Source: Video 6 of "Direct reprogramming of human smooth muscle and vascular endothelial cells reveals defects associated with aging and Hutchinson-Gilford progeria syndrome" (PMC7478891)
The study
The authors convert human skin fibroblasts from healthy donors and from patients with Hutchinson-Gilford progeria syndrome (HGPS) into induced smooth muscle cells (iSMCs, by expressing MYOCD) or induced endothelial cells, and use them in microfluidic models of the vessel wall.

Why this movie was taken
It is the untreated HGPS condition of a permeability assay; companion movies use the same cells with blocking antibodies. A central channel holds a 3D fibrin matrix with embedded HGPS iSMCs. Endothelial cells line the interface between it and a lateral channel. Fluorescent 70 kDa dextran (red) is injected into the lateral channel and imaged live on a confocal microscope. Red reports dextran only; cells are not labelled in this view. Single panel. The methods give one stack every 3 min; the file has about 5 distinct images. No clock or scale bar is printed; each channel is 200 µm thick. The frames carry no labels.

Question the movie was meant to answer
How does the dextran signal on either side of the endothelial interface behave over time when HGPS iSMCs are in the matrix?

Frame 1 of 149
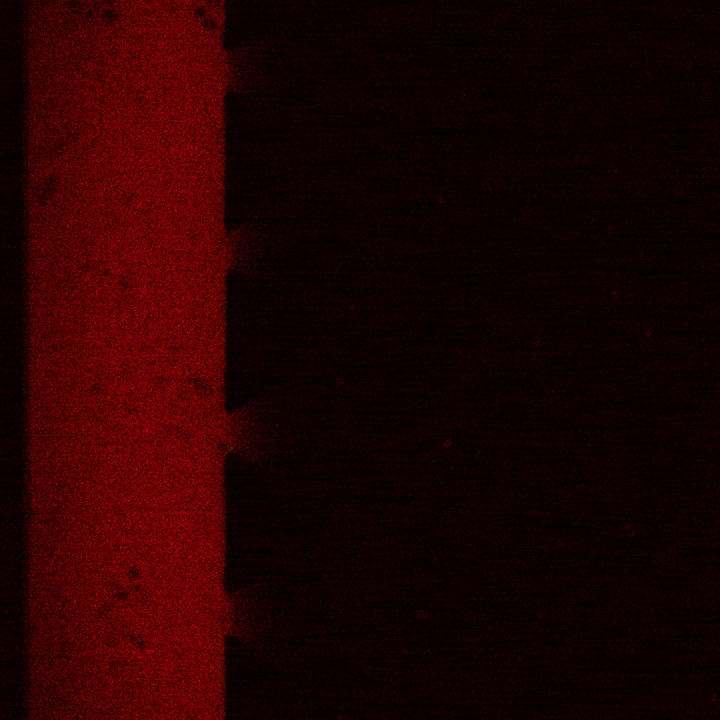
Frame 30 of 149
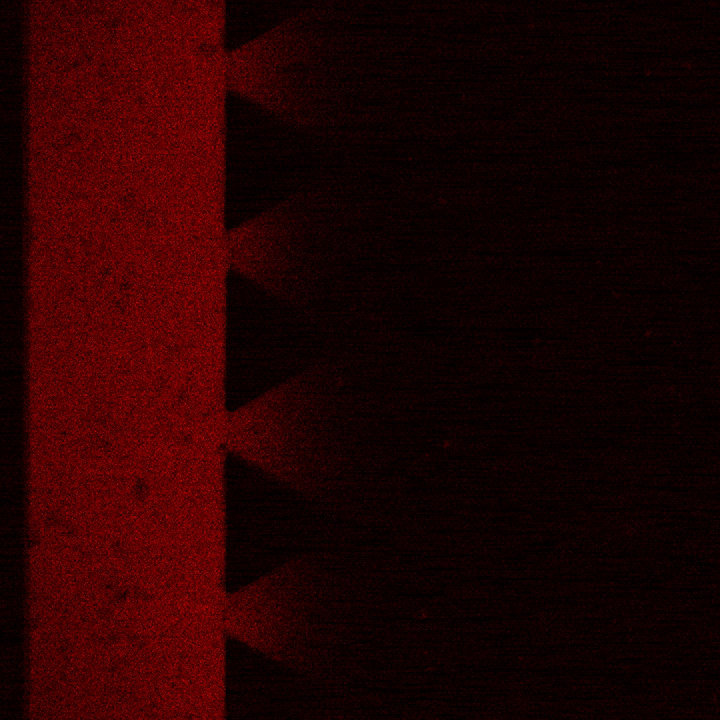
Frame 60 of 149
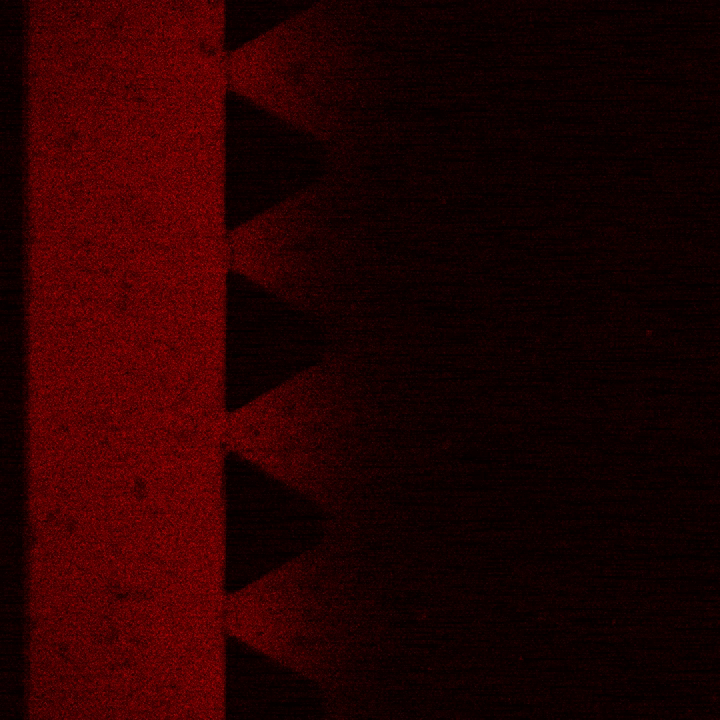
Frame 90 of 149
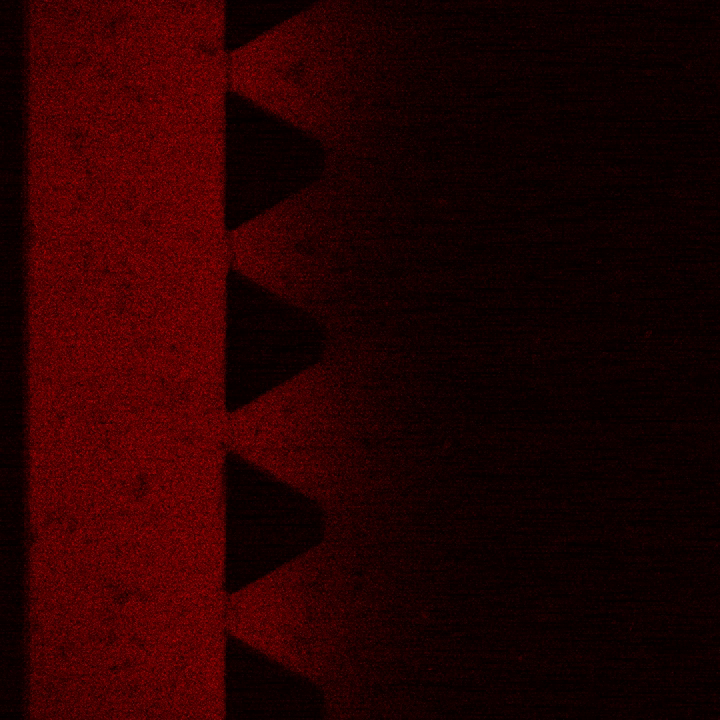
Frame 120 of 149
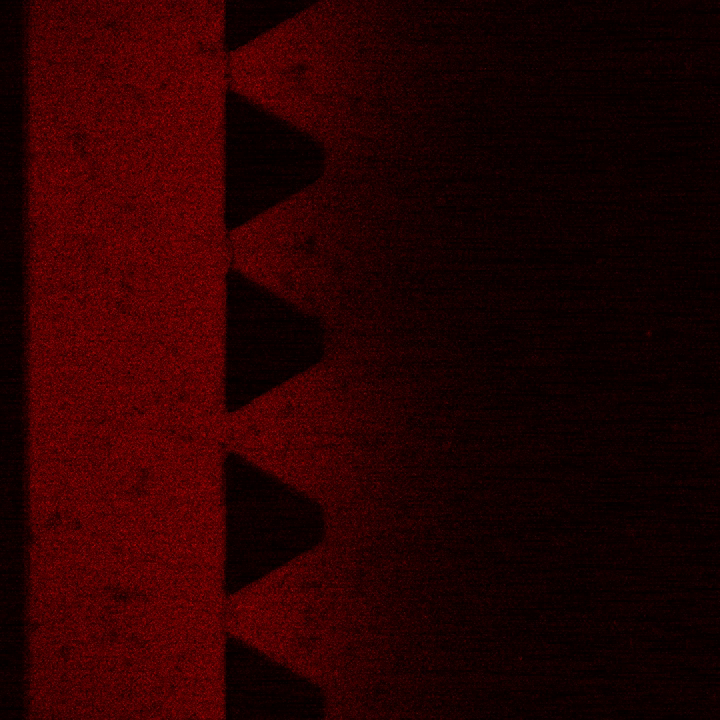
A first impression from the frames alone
Dextran entry does not slow as the step across the endothelium disappears, suggesting fluid flow or progressive junction loosening. Seen: the front fades out at about a quarter, a half, three quarters, then about one and slightly more than one lumen width over the five stacks. These steps are nearly equal, although gel inside three throats has come to match the lumen. The fans fill to a near-plateau, and the steepest fall lies around the post tips rather than at the narrow throats. Established: diffusion from a constant source slows with time, and spreading from a narrow throat into a widening fan should fall most steeply at the throat. Inference: fluid moving from lumen to gel carries part of the tracer, or the endothelium becomes more permeable during imaging. If it is flow, a permeability calculated as pure diffusion would mix a pressure difference with the cells' barrier function, and part of any difference between antibody conditions could be hydraulic.

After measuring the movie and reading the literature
Flowing fluid, not just diffusion, carries the dextran
In the one untreated progeria-cell movie of this vessel-leak test, the dye behaves as if pushed into the gel by a slow stream of fluid of roughly 0.2 micrometres per second, while the gel of the one BMP4-antibody movie shows no such stream, so the difference between these movies mixes fluid flow with leakiness; the cause of the stream is untested.

First, what could not be done: there are no beads, no pressure record and no second dextran size, and there is one movie per condition. The stream below is inferred from dye alone, and its cause is untested.

The first reader noticed that dextran keeps entering the gel at full pace while the step across the endothelium disappears. The pixels bear this out in 1 of 3 movies. Video 6 holds five real images. Its 10% front moves 60, 40, 45 and 45 px per interval, and the last interval admits about a third more dye than the first, while the gel inside the throats climbs from 36% to 85% of the lumen.

Diffusion cannot do this. Late in the movie the inner fan is nearly flat, yet the largest flux passes through it. A model given the measured level inside the throat, which allows the endothelium any history including loosening, failed with diffusion alone (rms 0.082) and fitted with a steady stream (0.0175). 4 of 4 throats agreed. Two-dimensional simulations without flow, with or without loosening, returned almost no flow, and those with flow returned the value put in. Even with no endothelium at all, a diffusivity near Video 7's would deliver far less than was seen. Tracer in view grew by 27%, so dye arrived along the channel. Intensity compression shrinks the flow but does not remove it.

The BMP4-antibody movie is the contrast. From 40 px inward diffusion alone fits (about 37 um2/s) and total tracer is constant; nearer the throat mouth a small apparent flow remains, which I attribute to blur or compression without proof. The Jagged 1 movie is intermediate and weak. So flow is supported and loosening as sole cause is not; modest added loosening remains possible.

The speed, about 1 um/s in the throats and 0.2 in open gel, rests on an estimated scale and the stated 3 min. A comparable device had 0.07-0.7 um/s at 2-8 mmH2O. The protocol aspirates medium and injects into one channel with no levelling step described, so a small unplanned head is a natural source; a layer that passes water more easily is another. The movies cannot choose.

The paper shows no time course or profile. Its box metric depends on an unstated orientation: +27, +6, +22% one way, +10, -2, +19% the other. Convection in gel devices is well known and others guard against it. What is new is its dominance in one of these three movies. This does not overturn the published direction; it qualifies how far these movies show barrier tightness. Equalised and reversed heads, beads and two dextran sizes would decide.

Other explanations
- Junction loosening with diffusion only: about 4% as sole cause. For: entry and the inside-throat level rise. Against: measured boundary already includes it and the interior fails; even no endothelium is too slow; a simulated loosening returns Q 154, not 3500. As an addition: about 25%; interval flows 3721, 3119, 3627, 4149 permit a modest rise, but constant flow fits nearly as well (0.0175 versus 0.0154).
- Intensity compression hiding a throat gradient: about 5%. Gamma 2: 0.063 versus 0.020; strong saturating curve: 0.041 versus 0.019. Flow still needed, but its size falls to about 2160-2440. The same curves remove most of the advantage of flow in Videos 7 and 8.
- Unequal intervals: about 2%. Free lengths 1, 0.82, 0.97, 1.15 still need flow.
- Dye through a gap or fluid film along the chip wall: about 7%; not separable in one plane, and itself a flow path.
- Late filling of the lumen: real in stack 1 (dim left side), but dropping that stack leaves Q 3478.
- Handling head versus cell biology as the reason the movies differ: cannot tell.

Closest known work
- PMC6697031 (opened), nearest: microfluidic post-and-gel device where 2, 8, 25 mmH2O give 0.07, 0.7, 4.3 um/s, flow concentrated between posts, Peclet numbers discussed. Same: small heads drive gel flow of this speed. Differs: deliberate flow, collagen, angiogenesis; no permeability assay.
- PMC6722679 (opened): microfluidic barrier permeability including 70 kDa dextran, equal flow rates to minimise trans-membrane pressure differences. Same: the confounder is recognised. Differs: porous-membrane bilayer, no gel.
- PMC11941619 (opened): dextran permeability in a gel microchannel; no match for pressure or convection words.
- PMC11234398 (not opened; abstract): transmural flow imposed on microvascular networks.
- PMC5578736 (not opened; abstract): dextran size separates diffusion from convection, in brain.
- PMC4291627 (recalled as possible protocol parent): not available.
Left as new: only that flow dominates 1 of the 3 movies of this comparison. Ten searches found no re-analysis of them; the search covers open titles and abstracts only.

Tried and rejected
Pure diffusion with constant D, D free per interval, free interval lengths, gamma 1.25-2, saturating curves, per-throat fits, dropping stack 1, per-stack lumen normalisation, 2D control simulations, and a no-endothelium upper bound.
Measurements against or limiting my reading:
- Beyond 115 px D and Q are poorly separable (Video 7 runs to the Q bound of -5000; Video 8 drifts to 2982-3494); not used as speeds.
- In Video 7 the fit from x=12 gives Q 1149 in the movie and 741-1435 in 4 of 4 throats, improving rms 0.0139 to 0.0081; from x=40 it is -134. I read the first as blur or compression near the steep interface, since simulations without flow do not produce it (114-154), but weak flow confined to the throat mouth is not excluded.
- Video 8 keeps Q 769-1017 from x=40 with only a small rms gain (0.0046 to 0.0040; 0.0053 to 0.0040).
- Flux over step rises 180 to 361 px per interval in Video 6 and stays 27-30 in Video 7; it would suggest loosening if flow were ignored.
- The 1D fit underestimates D by 5-15% and adds 40-200 to Q in simulations.

